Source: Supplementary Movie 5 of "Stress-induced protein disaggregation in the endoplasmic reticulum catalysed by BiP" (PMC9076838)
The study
The authors express a HaloTag (HT) protein, wild type or destabilised so that it tends to aggregate, in the endoplasmic reticulum (ER) of mammalian cells, and study how the ER handles it with and without ER stress.

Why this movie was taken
It belongs to a set of four on the turnover of the ER-targeted HT protein, wild type or the destabilised K73T variant, untreated or with tunicamycin. This one is wild type with tunicamycin (0.5 µg/mL), which blocks N-glycosylation and causes ER stress. (The file description also says "K73T" beside "WT", apparently a slip.) CHO-K1 cells stably expressing the protein were pulse-labelled with the red HaloTag ligand TMR (0.25 µM, 6 h), washed, and imaged in fresh medium. Red reports only HT protein labelled in the pulse; protein made later is dark. Labelled protein is shared between daughter cells at division, so the authors divide total red signal by cell confluence. Single panel, Incucyte 10x red channel, one frame every 4 h; printed clock 0 to 1 d 12 h. Field 0.88 x 0.65 mm; scale bar 200 µm.

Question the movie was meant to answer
How does the red signal from the labelled protein change over time in tunicamycin-treated cells?

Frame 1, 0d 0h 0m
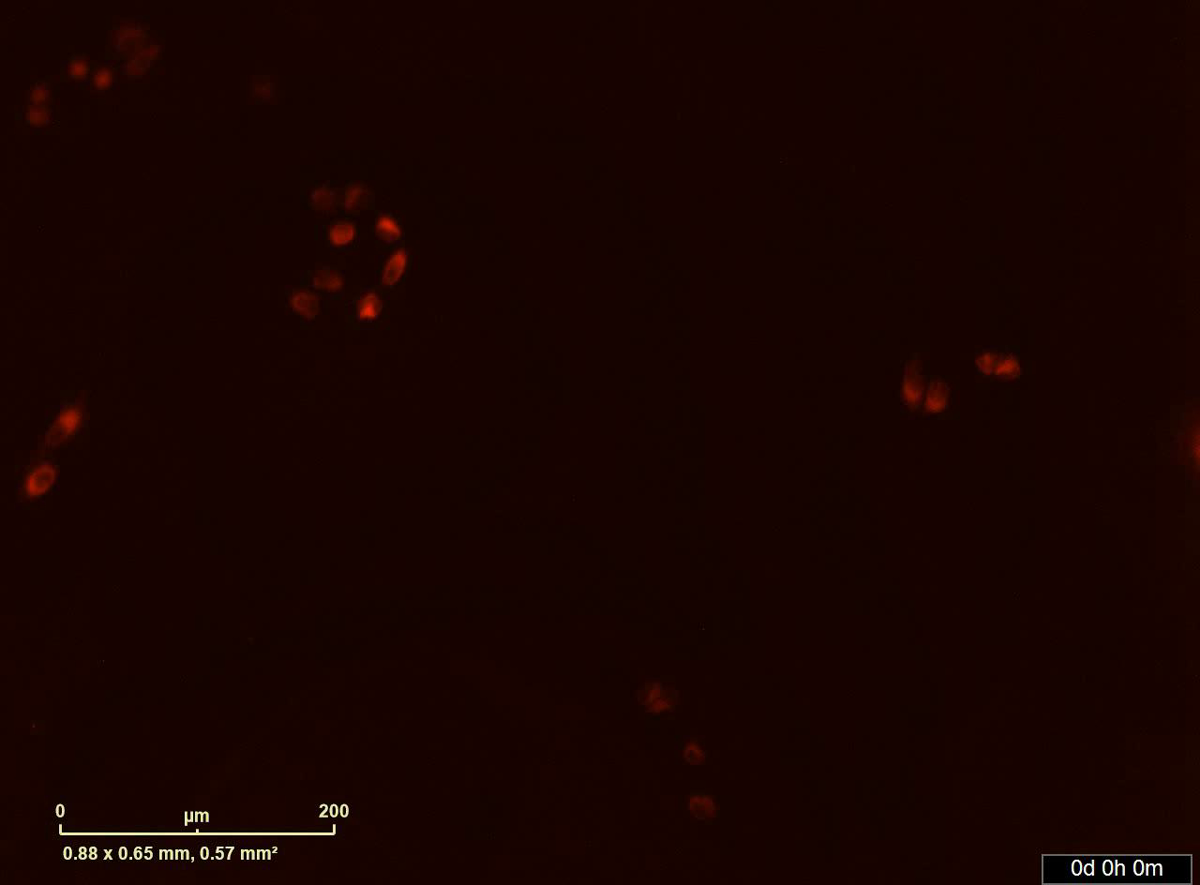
These CHO-K1 cells carry a cohort of wild-type HaloTag protein in the ER, and the movie begins the chase of that cohort. HaloTag binds its TMR ligand covalently, so after the wash the signal follows only molecules made before or during the pulse. A labelled molecule can leave a cell by degradation, for example through ER-associated degradation or autophagy of ER, or by secretion if it escapes retention. Division dilutes it between daughters without destroying it. Tunicamycin blocks the first step in building the N-glycan precursor, so many newly made glycoproteins misfold. In other work this activates the unfolded protein response, which slows translation and raises chaperone and degradation capacity. The experiment asks whether a stressed ER keeps or clears an already made, well-folded protein.

At time zero the cohort is plentiful and still inside the cells. In the best-resolved cells TMR surrounds a darker centre, probably the nucleus, or is concentrated on one side of it, as expected for perinuclear ER; 10x cannot resolve ER tubules or small aggregates. About two dozen labelled cells sit sparsely in small groups, probably clonal, with room to divide. Their brightness varies severalfold, probably from differing expression, though focus may contribute. Stress itself cannot be read from this frame.

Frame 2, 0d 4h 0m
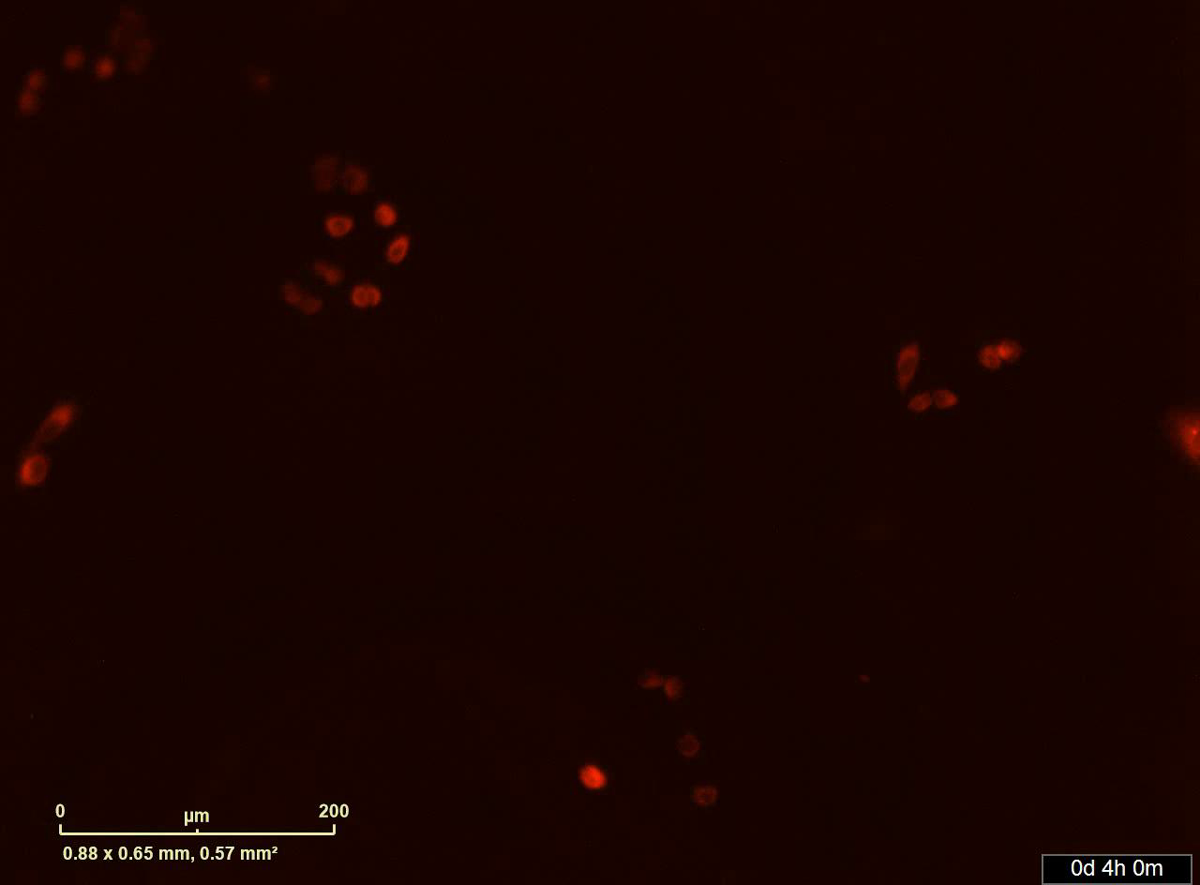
The cells are still dividing four hours into the chase, and they keep the labelled HaloTag. Single cells at time zero have become close pairs in at least three places: the lower left cell of the right-hand group, and two cells along the lower side of the large cluster. In the lower group two bodies now lie where one blurred, lobed patch lay, but that patch held about twice the label of its neighbours, so it may have been two overlapping cells already. Daughters in a pair look similarly bright, so the ER and its cargo were shared roughly evenly. Splitting halves the amount per cell, but not at once the concentration, so daughters need not look half as bright. Tunicamycin has therefore not stopped division yet; probably these cells were already committed to it.

No group loses label: summed over whole groups, which division cannot change, TMR signal is up by 2 to 25%. A closed cohort cannot grow, so the rise is probably sharper focus or changed cell shape, perhaps with a little residual ligand binding new protein. TMR still surrounds a dark centre in several cells, and no rapid clearance is visible. The bright, compact cell beside the lower group has no labelled precursor nearby. It is probably a loose cell that drifted in already labelled, adding red signal without new synthesis.

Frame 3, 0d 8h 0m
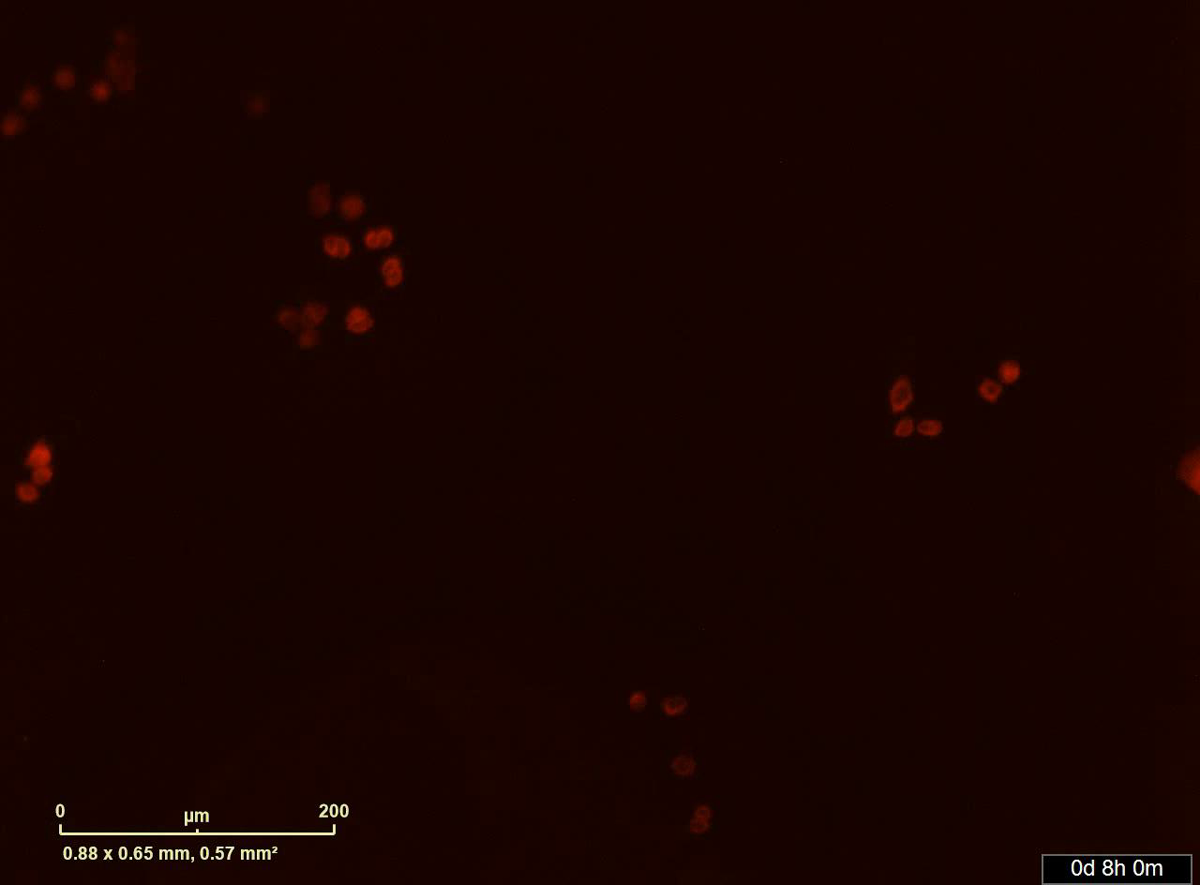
The cells keep dividing between four and eight hours and carry the labelled HaloTag into their daughters, so more cells now share the same cohort. In the large cluster, three neighbouring single cells have each become two-lobed or paired, as has the lowest cell of the lower group, and the pair at the left edge is now three cells. There the lowest cell holds about half the label of its parent, as even sharing of the ER predicts. Neighbours dividing within one interval fits clonal relatives with similar cycle timing. Tunicamycin has still not visibly arrested the cycle. Several earlier daughter pairs have moved apart.

The left group also contracts: its spindle-shaped cells have become compact, and their labelled area falls by about a third, from roughly 1,500 to 1,000 µm², while their summed TMR changes by only about 5%. The ER cargo is being packed more tightly, not removed. Division rounds cells, but weakened adhesion is possible too, since tunicamycin also strips N-glycans from adhesion receptors; in keratinocytes an integrin needs them for attachment [PMC3206902].

Daughters are dimmer, yet the group totals move by no more than about 7% in either direction, so dilution explains the dimming better than degradation. TMR still rings a dark centre in the clearest cells, consistent with perinuclear ER retention. The bright, compact cell beside the lower group is gone, probably drifted away, a loss of signal that is not intracellular degradation.

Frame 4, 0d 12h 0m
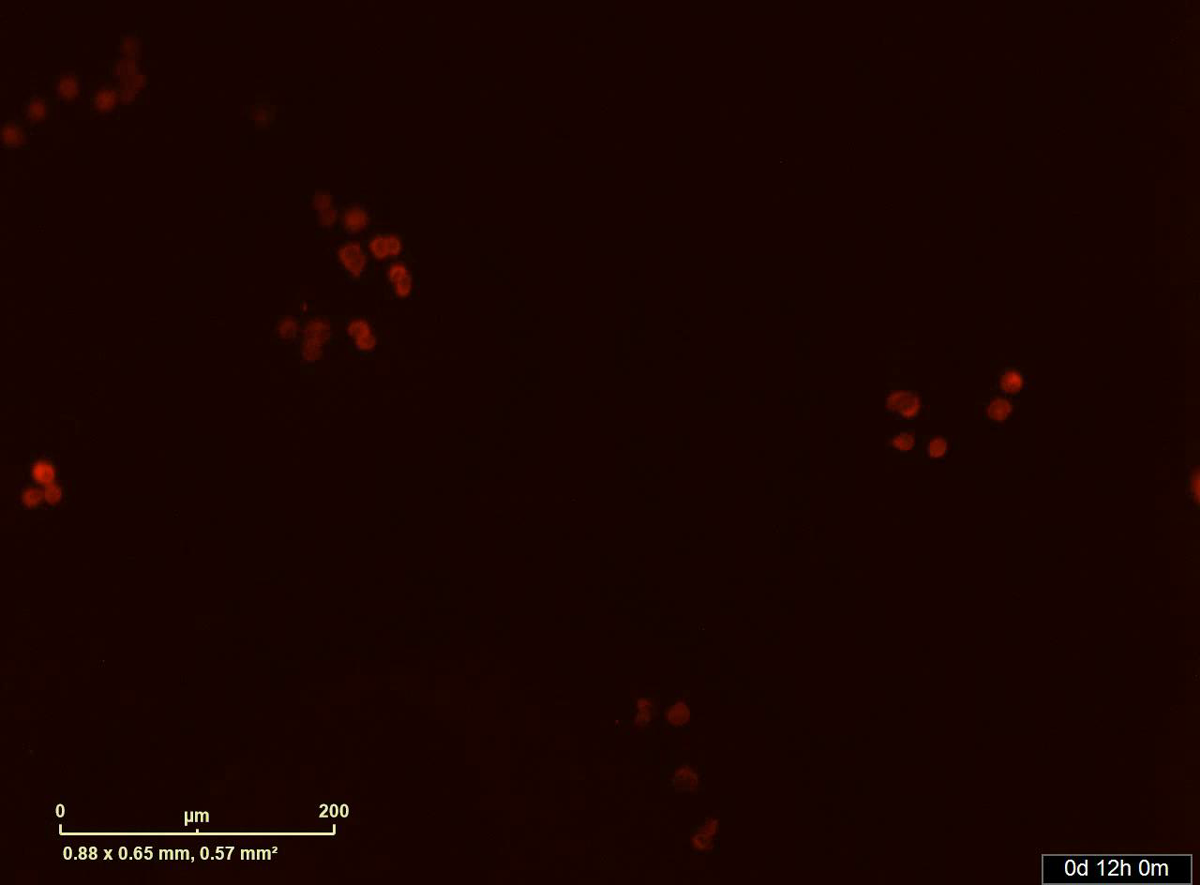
The cells still hold the labelled HaloTag at twelve hours, and a few are still dividing it between daughters. The leftmost cell of the lower group and the upper-left cell of the right-hand group now look two-lobed, so they have probably divided. The bright pair at the lower right of the large cluster, which was already two-lobed at four hours, only opens out again. Division therefore continues after half a day in tunicamycin, though these frames alone cannot show whether the cycle has slowed.

The two-lobed cell in the middle of the large cluster now looks like one angular cell with TMR around a dark interior. Either its daughters overlap or it has not finished dividing; these frames do not separate the two.

The upper right-hand pair, which did not divide, does not dim: its upper cell is rounder and slightly brighter. Summed over each group, TMR signal stays within about 3% of its eight-hour value at the left edge, rises by 3 to 4% in the large cluster and right-hand group, and by about 12% in the lower group. This supports slow turnover of folded protein already in the ER rather than rapid stress-induced clearance. The upper-left cells are out of focus and also hold a steady total.

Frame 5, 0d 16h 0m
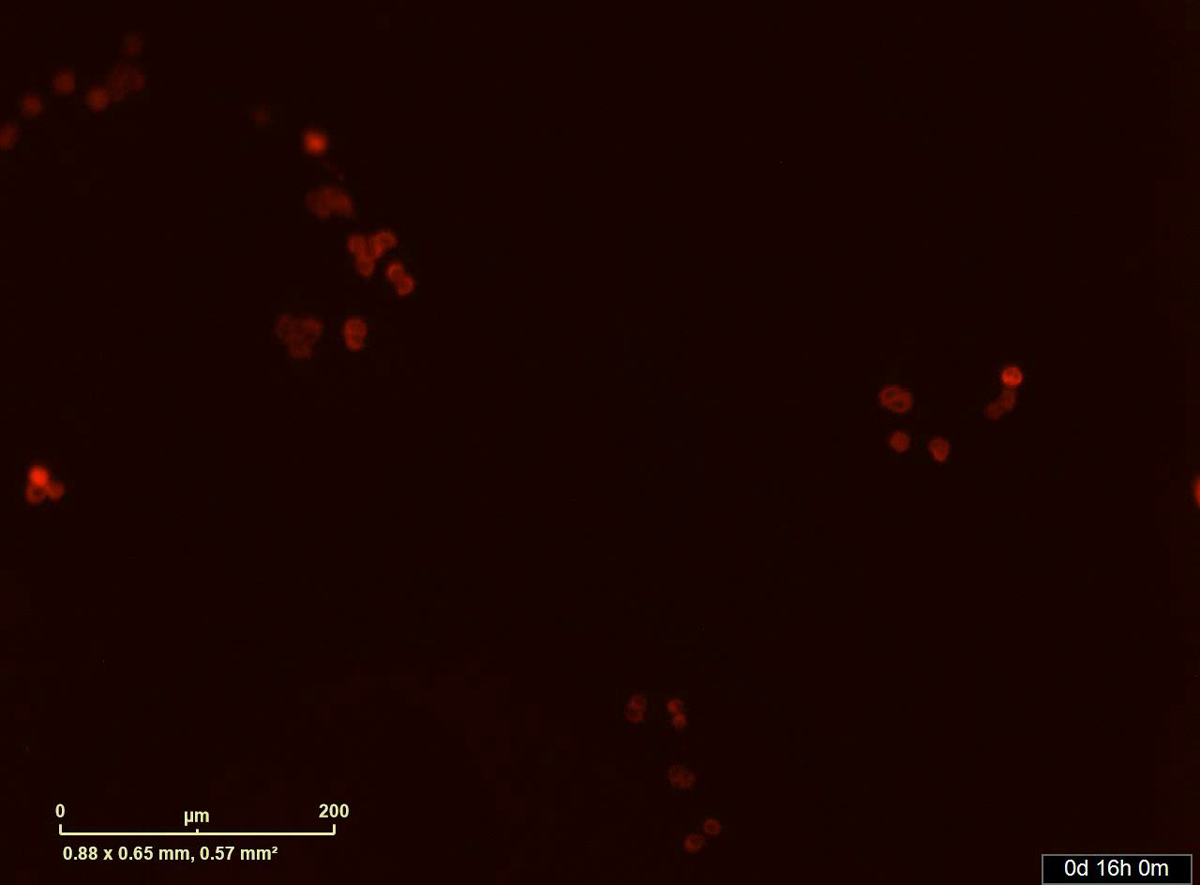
The cells still divide after sixteen hours in tunicamycin, and dilution accounts for the clearest dimming. The lower cell of the upper right-hand pair has become two dimmer lobes, whereas its undivided neighbour becomes rounder and brighter. In the lower group the upper right cell is now a small pair, the lowest two-lobed cell has separated into two, and the middle cell is broader and may be starting to divide. The angular cell in the large cluster also looks two-lobed, probably a division. Two dark centres now support the division inferred earlier in the two-lobed right-hand cell.

TMR still surrounds dark centres and no attached group loses more than a few per cent of its total, consistent with folded HaloTag being retained in the ER without rapid clearance.

A bright, rounded cell appears above the large cluster. It has probably drifted in: the cluster's dim upper cells keep all their label, drawn into one clump, and the newcomer alone carries about as much as that whole clump. The left trio contracts further and its upper cell is brighter, while the trio's total is down by only about 3%. Rounding is therefore concentrating existing label; mitosis, loosening or stress could cause it, and these frames cannot say which.

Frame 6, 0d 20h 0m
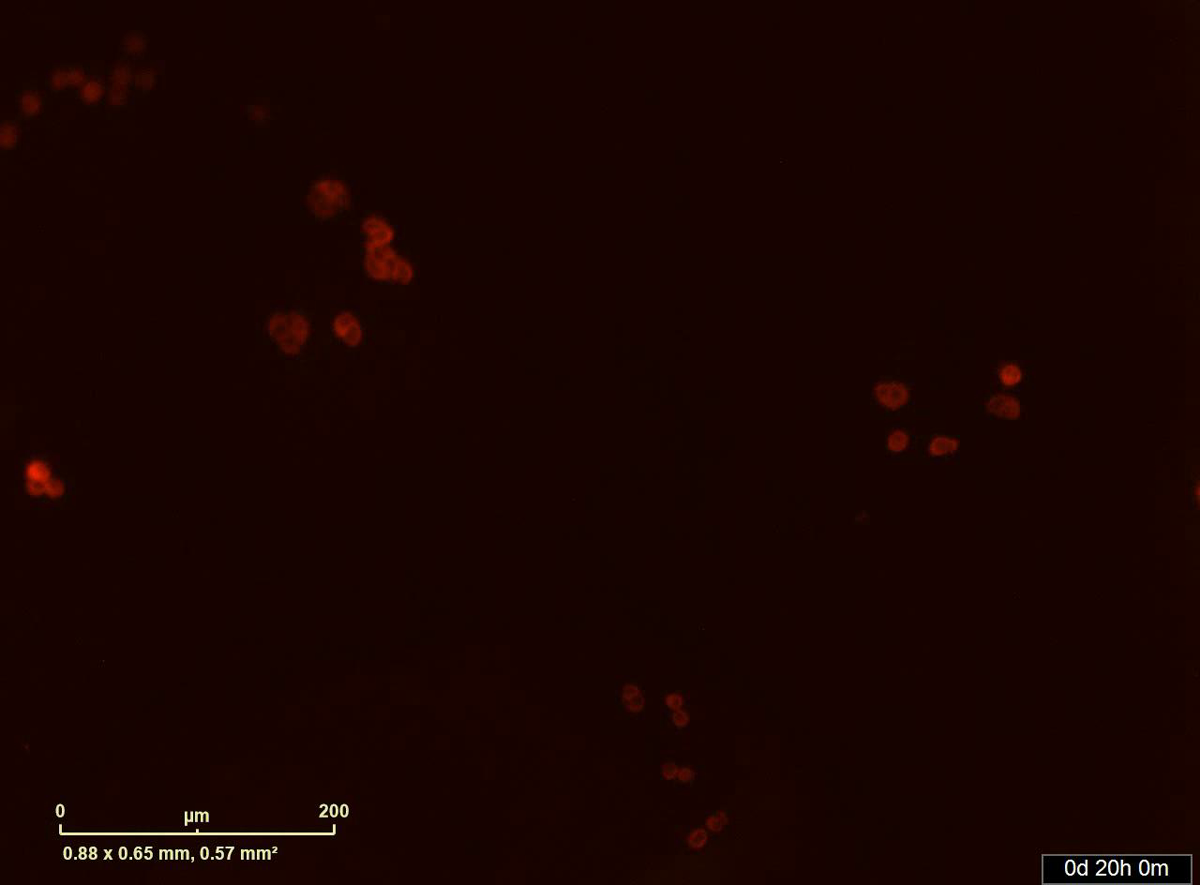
Division continues at a low rate, and the cells keep their labelled HaloTag. In the upper-left chain one cell has become two dimmer ones, and the middle cell of the lower group has resolved into two touching cells. The first eight hours had more new pairs, so tunicamycin stress may be delaying the cycle, but so few cells cannot show it. Elsewhere daughters mainly rearrange: sisters in the large cluster pack together, and the right-hand two-lobed pair draws into one compact patch.

TMR still rings dark centres. The undivided right-hand cell is less bright than at sixteen hours, but it had brightened as it rounded, and it still holds about what it did at twelve hours. Group totals are steady or slightly higher. This again favours slow turnover of folded protein in the ER, with division lowering the amount per cell.

The bright rounded cell above the large cluster is gone, probably a loose cell that drifted off, so its loss is not degradation. The left trio's bright upper cell, compact since about twelve hours, persists without splitting. Eight hours is long for normal mitosis, so prolonged arrest, poor attachment or dying is likelier, though it may have rounded anew between frames.

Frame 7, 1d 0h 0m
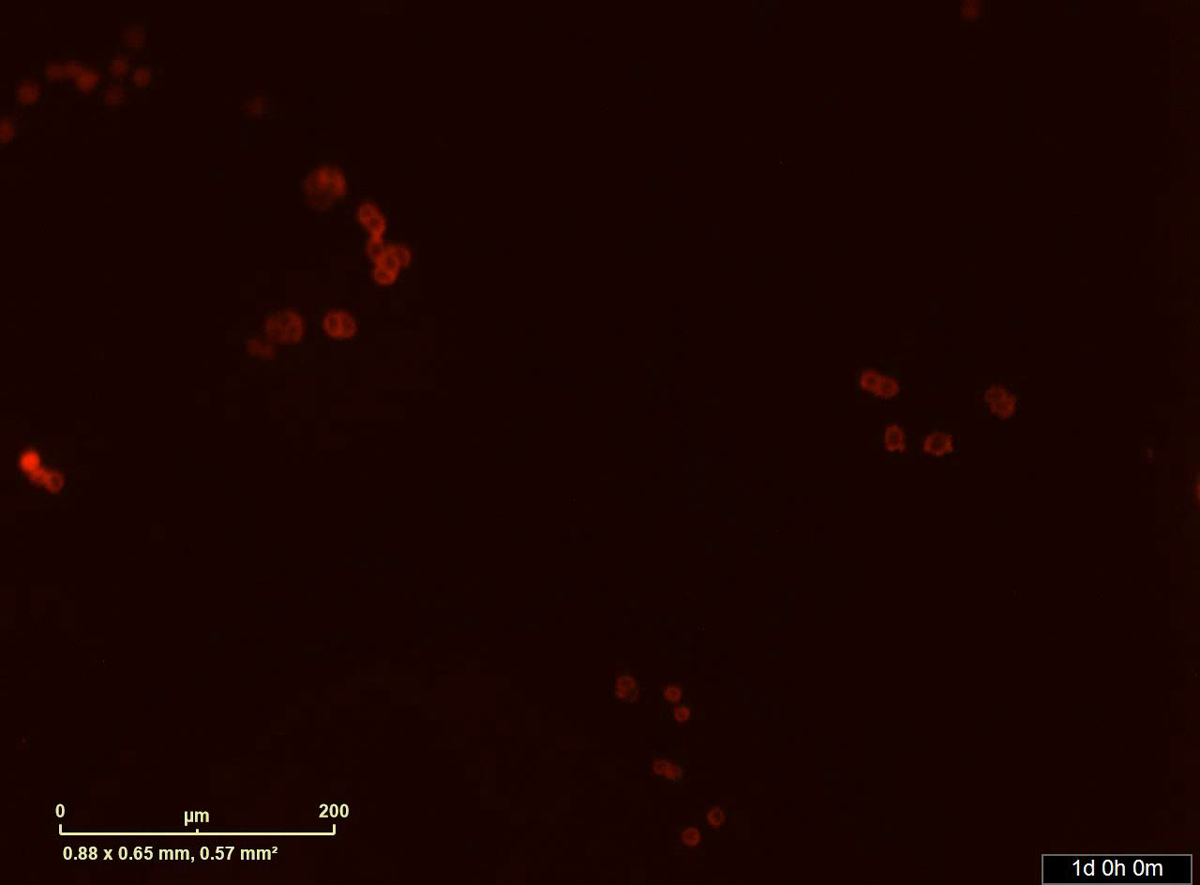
The cells keep the labelled HaloTag in their ER a full day into the chase, and division has all but stopped. No clearly new division stands out. Daughters mostly separate or rearrange: sisters in the lower group move apart, the right-hand two-lobed cell resolves into two rings, the blurred upper-left clump opens into separate cells, and packed cells in the large cluster spread into a chain. The cluster's lower right cell shows two dark centres, but it was already two-lobed.

TMR outlines these centres clearly, so much of the pulse-made protein survives. The totals of the large cluster, lower group and left trio are no lower than at twenty hours, again consistent with slow turnover despite tunicamycin.

The bright undivided right-hand cell is gone. The neighbouring patch has gained little label, while the group's total falls by about a fifth, so the cell detached and left rather than merging; its disappearance is not degradation. It was the roundest cell of its group, which fits weak attachment. The faint cells beside the large cluster and at the upper edge are out of focus and may have moved in.

The left trio's bright cell is still compact and unsplit, now for about twelve hours, which further favours arrest, poor attachment or dying over normal mitosis.

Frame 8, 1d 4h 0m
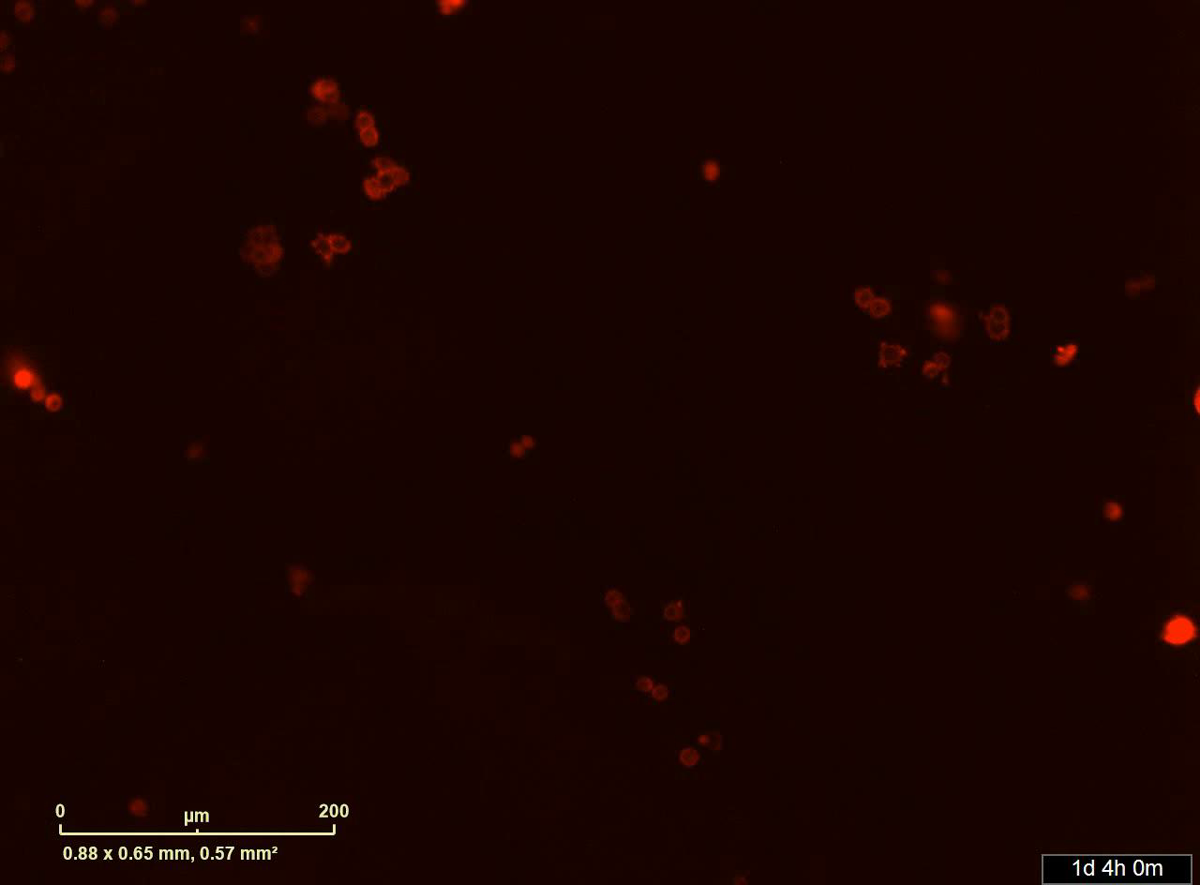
The attached CHO-K1 cells still keep labelled HaloTag, but the main change is an influx of loose, already labelled cells. Several compact or blurred cells appear in formerly empty areas, including a very bright one near the right edge and a blurred one amid the right-hand group, and total red in the field jumps by about half. The whole view has also shifted by about 60 µm, so disturbance of the plate may have moved detached cells; one or two at the lower edge simply entered view. Their label was not newly made in these groups, so the jump is not synthesis. Tunicamycin toxicity could have loosened them, but their origin is unseen.

In the attached groups TMR still rings dark centres, and the large cluster and lower group hold slightly more signal than four hours ago, again favouring slow turnover. Some outlines are now more irregular and spotted; the right-hand cells were already turning angular at twenty-four hours, and sharp focus helps show it. This suggests changed ER or cell shape, perhaps stress, retraction or blebbing. One cell in the lowest group is faint beside a bright spot, which could be condensed ER, a bleb or a fragment. The angular right-hand cell looks two-lobed, from division or fragmentation. The left trio's compact cell remains unsplit after about sixteen hours, arguing further against normal mitosis.

